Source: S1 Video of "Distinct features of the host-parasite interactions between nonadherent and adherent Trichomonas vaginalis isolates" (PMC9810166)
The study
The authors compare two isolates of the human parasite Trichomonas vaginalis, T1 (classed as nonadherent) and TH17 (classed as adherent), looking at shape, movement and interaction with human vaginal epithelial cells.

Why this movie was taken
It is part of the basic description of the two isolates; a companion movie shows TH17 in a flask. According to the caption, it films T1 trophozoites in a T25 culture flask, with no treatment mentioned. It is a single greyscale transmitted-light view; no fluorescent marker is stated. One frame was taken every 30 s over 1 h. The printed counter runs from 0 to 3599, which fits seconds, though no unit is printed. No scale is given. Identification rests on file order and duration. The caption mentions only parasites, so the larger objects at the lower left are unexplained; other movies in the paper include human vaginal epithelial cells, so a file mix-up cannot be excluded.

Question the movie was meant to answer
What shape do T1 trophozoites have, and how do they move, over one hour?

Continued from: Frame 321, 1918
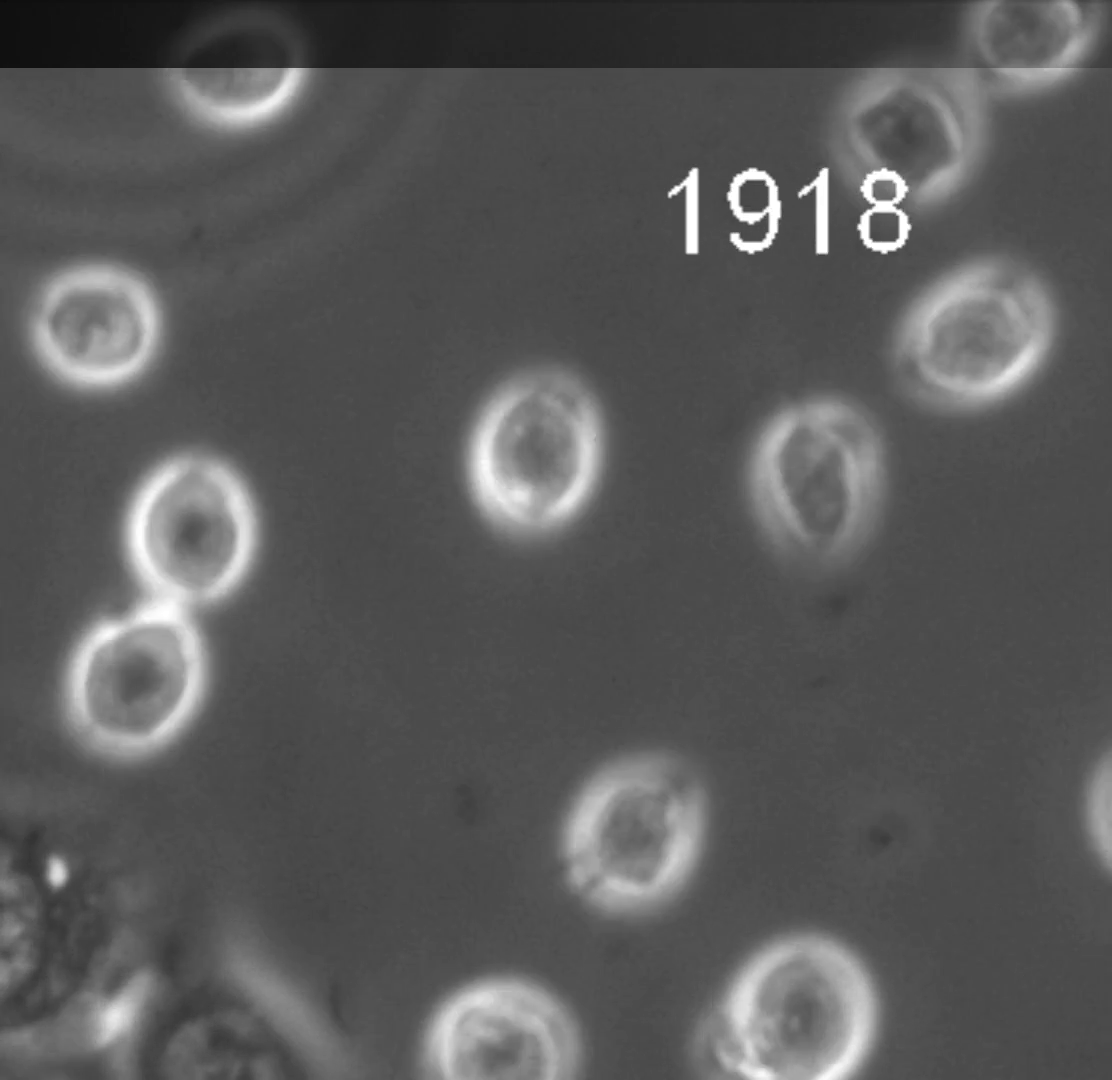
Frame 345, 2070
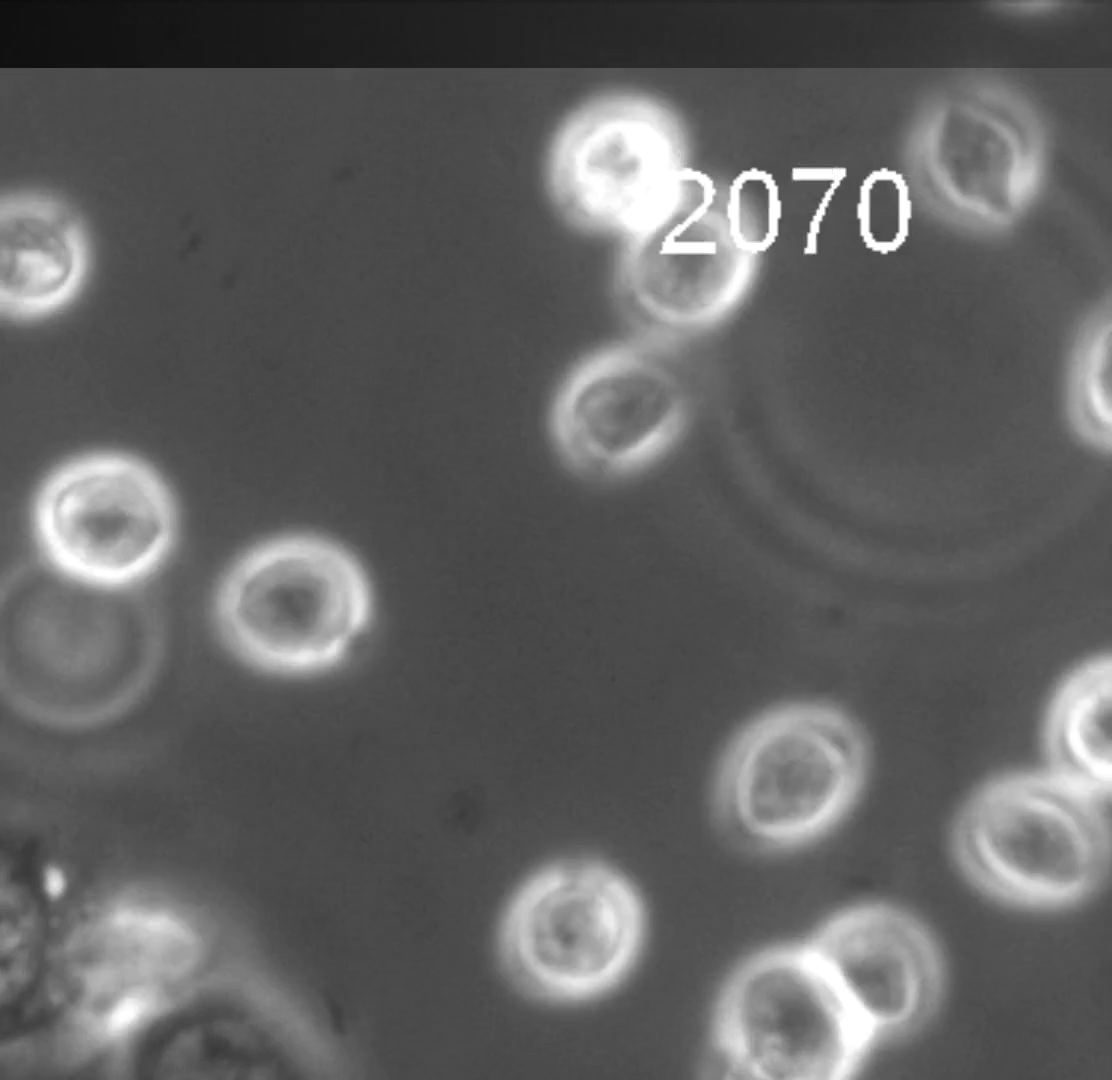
T1 trophozoites return to active pairing, and their contacts still loosen within a minute or two. The pair above the host-like cells gains a third member by clock 1979; the row folds into a tight triangle by 2040, but by 2070 only two separate sharp cells remain there. Two central cells draw together over about a minute, join by 2008 and rotate; by 2070 they probably form a looser row with a cell from the upper edge. Mild stickiness and flagellar pull still explain both.

The large trophozoite near the bottom barely travels while two parasites press against it at 1979 and its partner's position later changes, by swinging or replacement. Its staying put supports loose hold on the plastic, without spreading.

At 2070 a hazy bright body appears between the host-like cells and partly veils the process. Arriving within one interval, it is probably a defocused trophozoite overlying them, but host-cell swelling or blebbing is possible; later frames must decide.

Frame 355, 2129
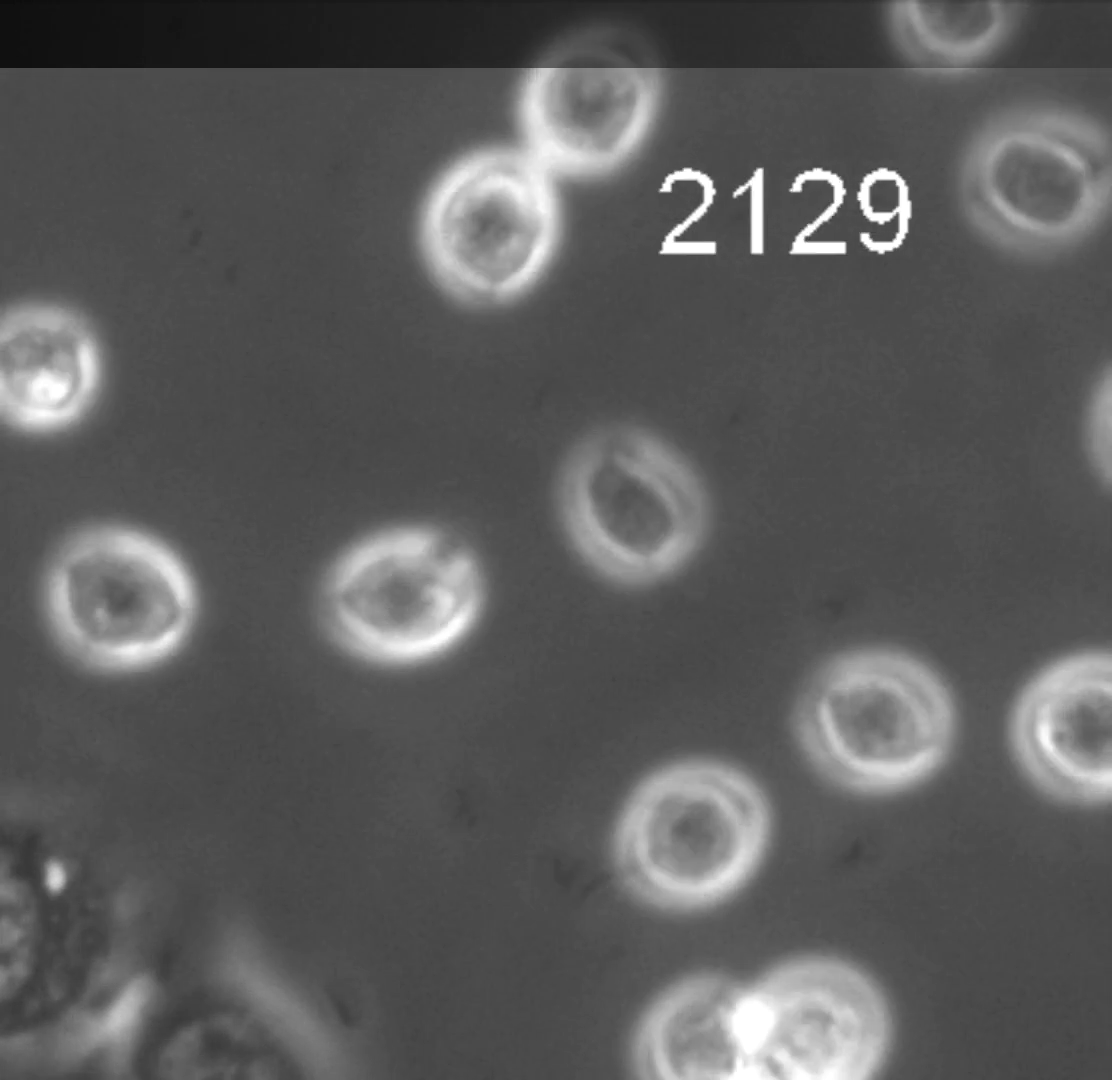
T1 trophozoites loosen one group while keeping two contacts that pivot. The uppermost row of three breaks by clock 2100: two cells press together along a bright seam, and the third is left alone as a defocused sphere passes over it. By 2129 the pair has shifted sideways and meets over a narrower contact. The large bottom trophozoite and its partner also stay joined, but now lie side by side, probably after swinging around each other. The pair at the opposite edge loses one member by 2100. Weak, sliding stickiness still fits.

One unpaired trophozoite near the host-like cells travels almost a body length, and its rim notch rotates yet stays roughly on the leading side. Here the notch could mark the flagellar pole, although two intervals are thin evidence.

The hazy body over the host-like cells is gone by 2100 and both cells look as before, so it was probably a passing trophozoite, not blebbing. No trophozoite flattens.

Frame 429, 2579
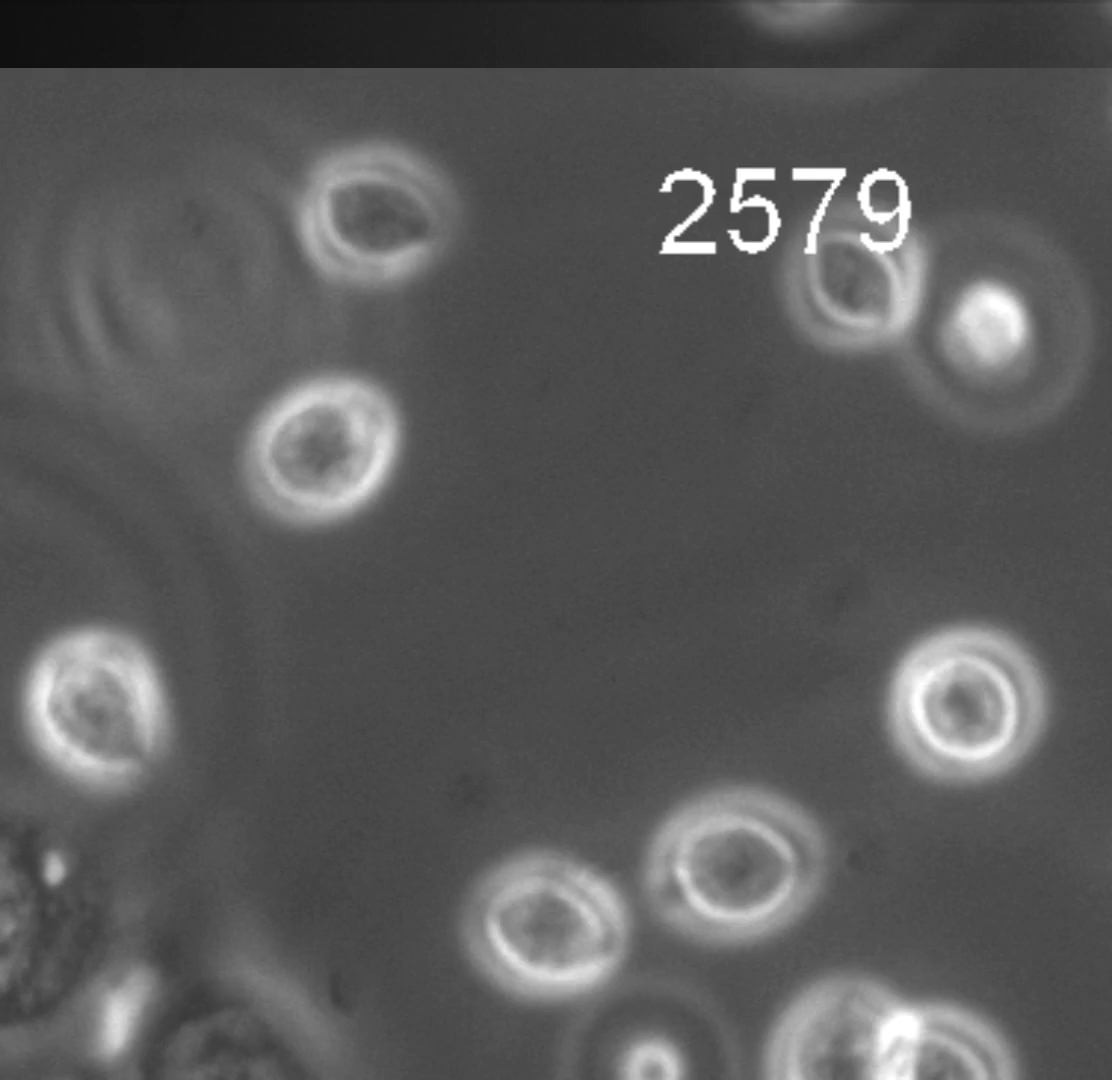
T1 trophozoites continue to pair and release, and one contact on the right shows the whole cycle. Two separate cells at clock 2340 touch by 2369 and are pressed together along a broad bright seam by 2400. They remain joined but reoriented at 2490, over a narrower junction, and are apart by 2520, so the contact lasted about two minutes. A dark notch on the ovoid member, if it is the same cell throughout, lies beside the junction before release and away from its partner afterward. That fits a turning cell peeling free, probably under flagellar pull. The rounder member hardly travels before, during or after the contact. An upper pair joined at 2400 has separated by 2490.

The large trophozoite at the lower edge still keeps its place. Its neighbours change between 2220 and 2310, but from 2340 a bright-seamed partner is present in every frame through 2579, about four minutes if the counter is in seconds and if it is the same cell. Firm and weak contacts therefore coexist in one field.

The bright strand between the host-like cells, already tilted and shorter-tailed than at the start, broadens by 2490 and stands more upright and compact at 2579. Slow edge retraction or ruffling is possible, but the host-like cells are also losing sharpness, so focus may contribute, and no trophozoite visibly touches the strand. No parasite flattens.

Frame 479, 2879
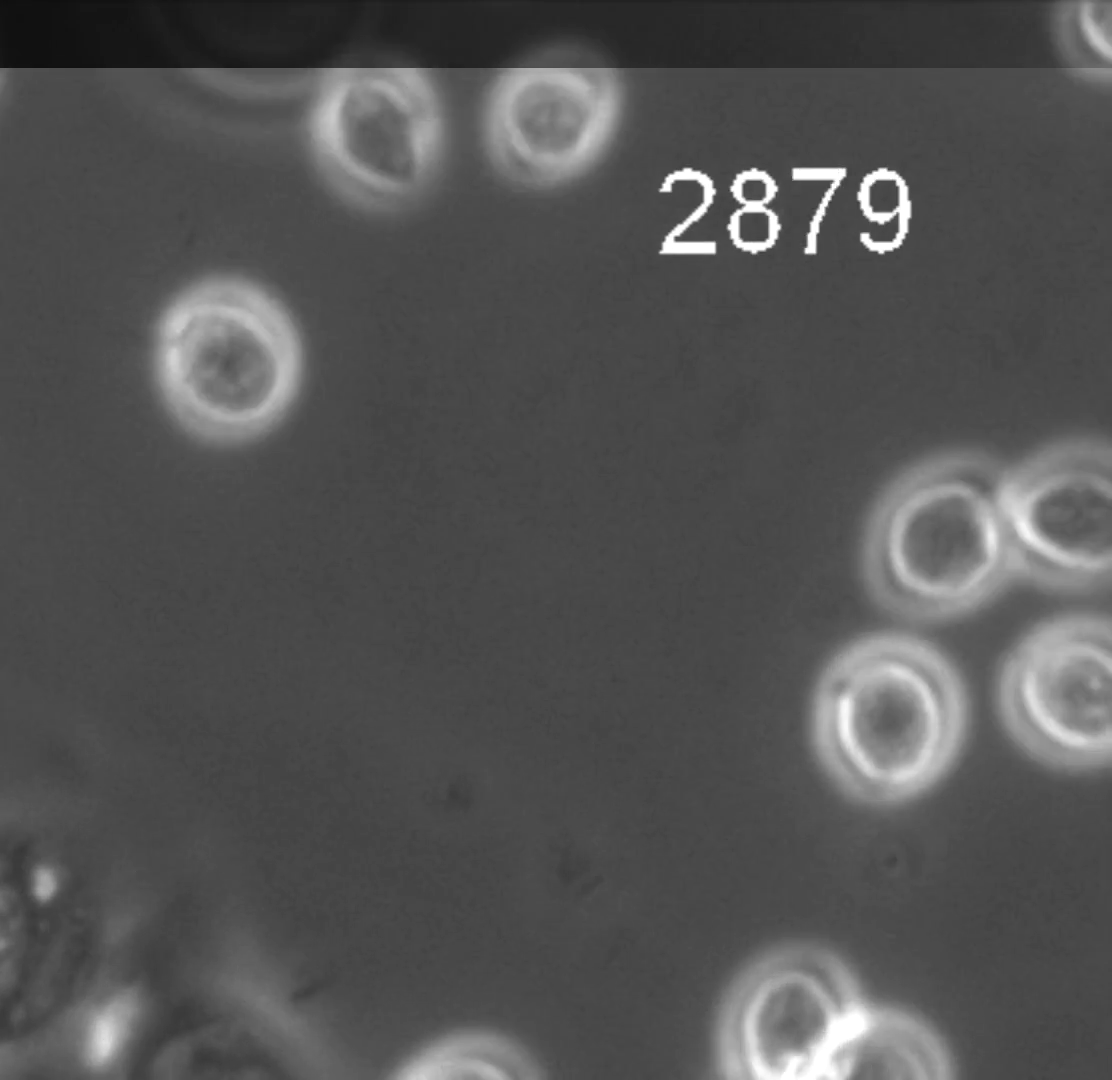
T1 trophozoites assemble and release another group, with brief and longer contacts occurring together. On the right, a round cell stays nearly in place alone until clock 2640; parasites from the adjoining edge reach it by 2700 and build a cluster, bright-seamed by 2790. By 2879 the round cell is free, while two others still touch. It shifts only about half a body length, so it may be weakly held to the plastic. The upper pair touches, parts, presses together at 2700 and parts again, and a pair near the middle of the lower field joins by 2610, pivots by 2640 and is broken by 2700. All this is as expected of mild stickiness opposed by flagellar pull. At the bottom, the large cell's earlier contact lasts until at least 2640; the pair seen there from 2760 keeps its seam through 2879, a firmer contact.

The trophozoite near the host-like cells leaves the field with its notched, tapered end trailing. That may be the axostyle tip, so my link between a leading notch and the flagellar pole does not generalise.

The bright strand between the host-like cells stays compact while their interiors blur further. The gradual blur points to a drifting focal plane and makes small changes at host edges hard to judge. No parasite flattens or lodges there.

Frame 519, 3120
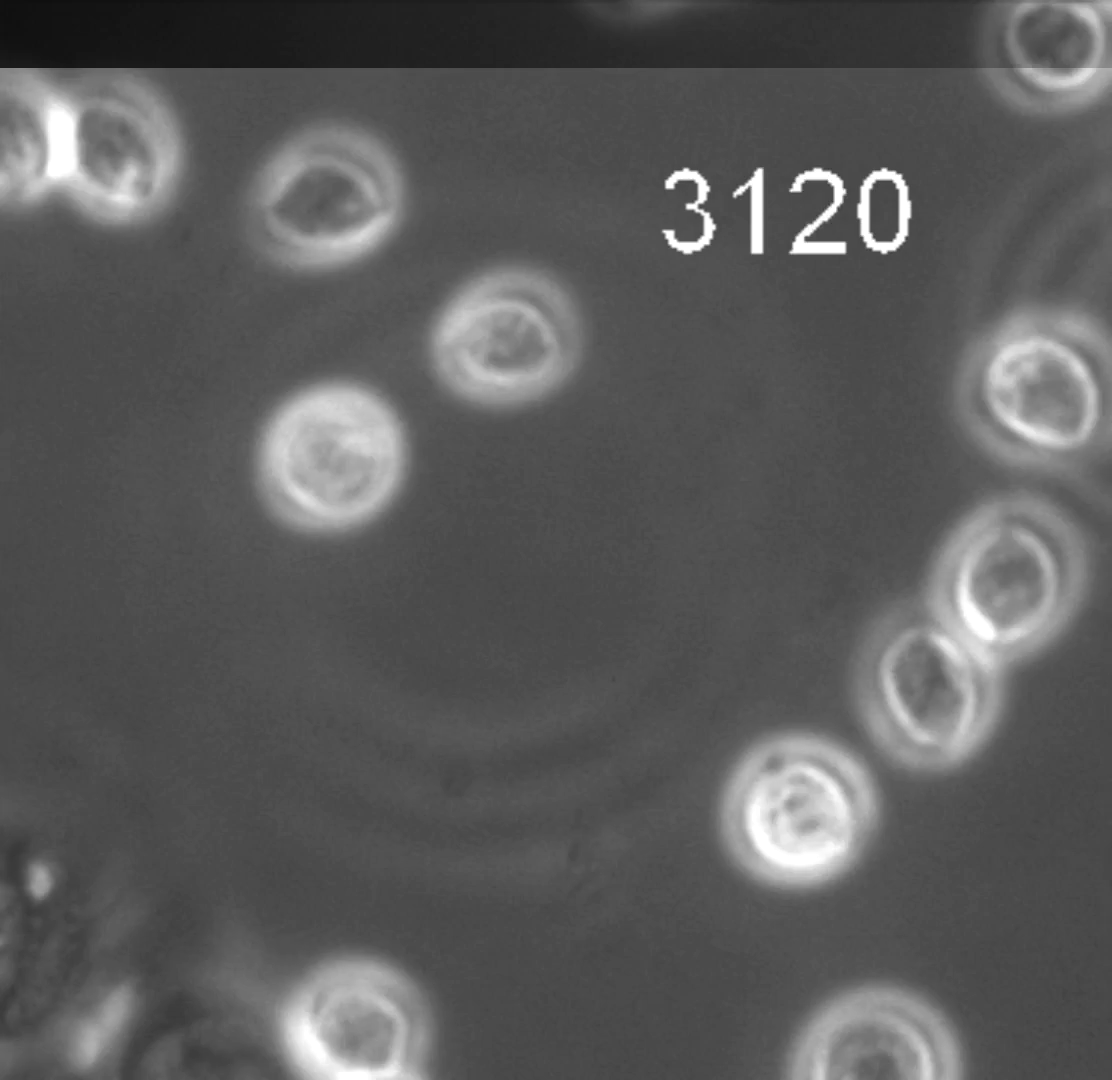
T1 trophozoites keep breaking and rebuilding contacts, and the right-hand cells do so repeatedly. Their pair pivots from side by side to stacked by clock 2910, keeps a bright junction at 2968 and probably parts by 3000, when one cell stands alone. By 3030 it has probably rejoined two others in a row of three, which swings to a diagonal by 3090 and loses its end member by 3120. Sliding, mild stickiness opposed by flagellar pull still fits.

The round cell beside them creeps about one body length overall without joining, so any hold on the plastic is loose enough to slip. The bottom pair keeps its seam until at least 3060, a contact of about five minutes if the counter is in seconds; its partner is out of view by 3120.

Another trophozoite moves close to the host-like process by 3120, possibly touching it. The host-like cells show no sustained change, and no parasite flattens.

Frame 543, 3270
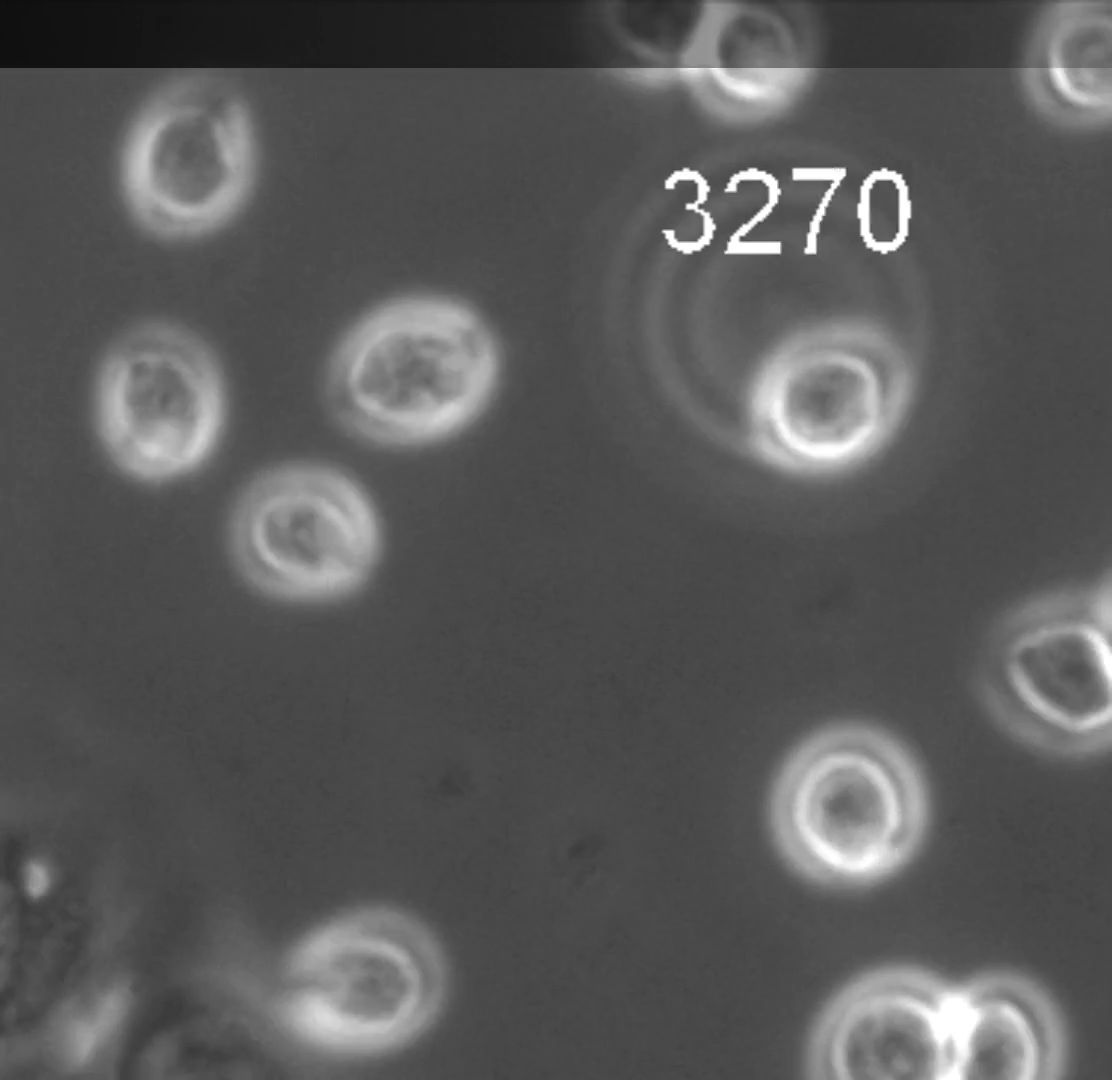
T1 trophozoites are still pairing, pivoting and parting late in the hour. Two central cells join by clock 3150; the smaller swings around the larger by 3240, along a bright seam, and they are separate at 3270. A contact of roughly two minutes that slides before releasing again fits mild stickiness opposed by flagellar pull. The right-hand pair also pivots while joined until at least 3210, but the field edge then hides its partner.

The round cell beside them drifts less than half a body length, and the bottom cell barely moves while gaining a bright-seamed partner. Weak hold on the plastic therefore regains some support for the round cell, although low flagellar effort would look the same.

The trophozoite near the host-like process moves away by 3150, wanders, then probably returns by 3270, its gapped side facing the process and perhaps touching it. This suggests repeated encounters rather than stable attachment. The host-like cells look unchanged, and no parasite flattens.

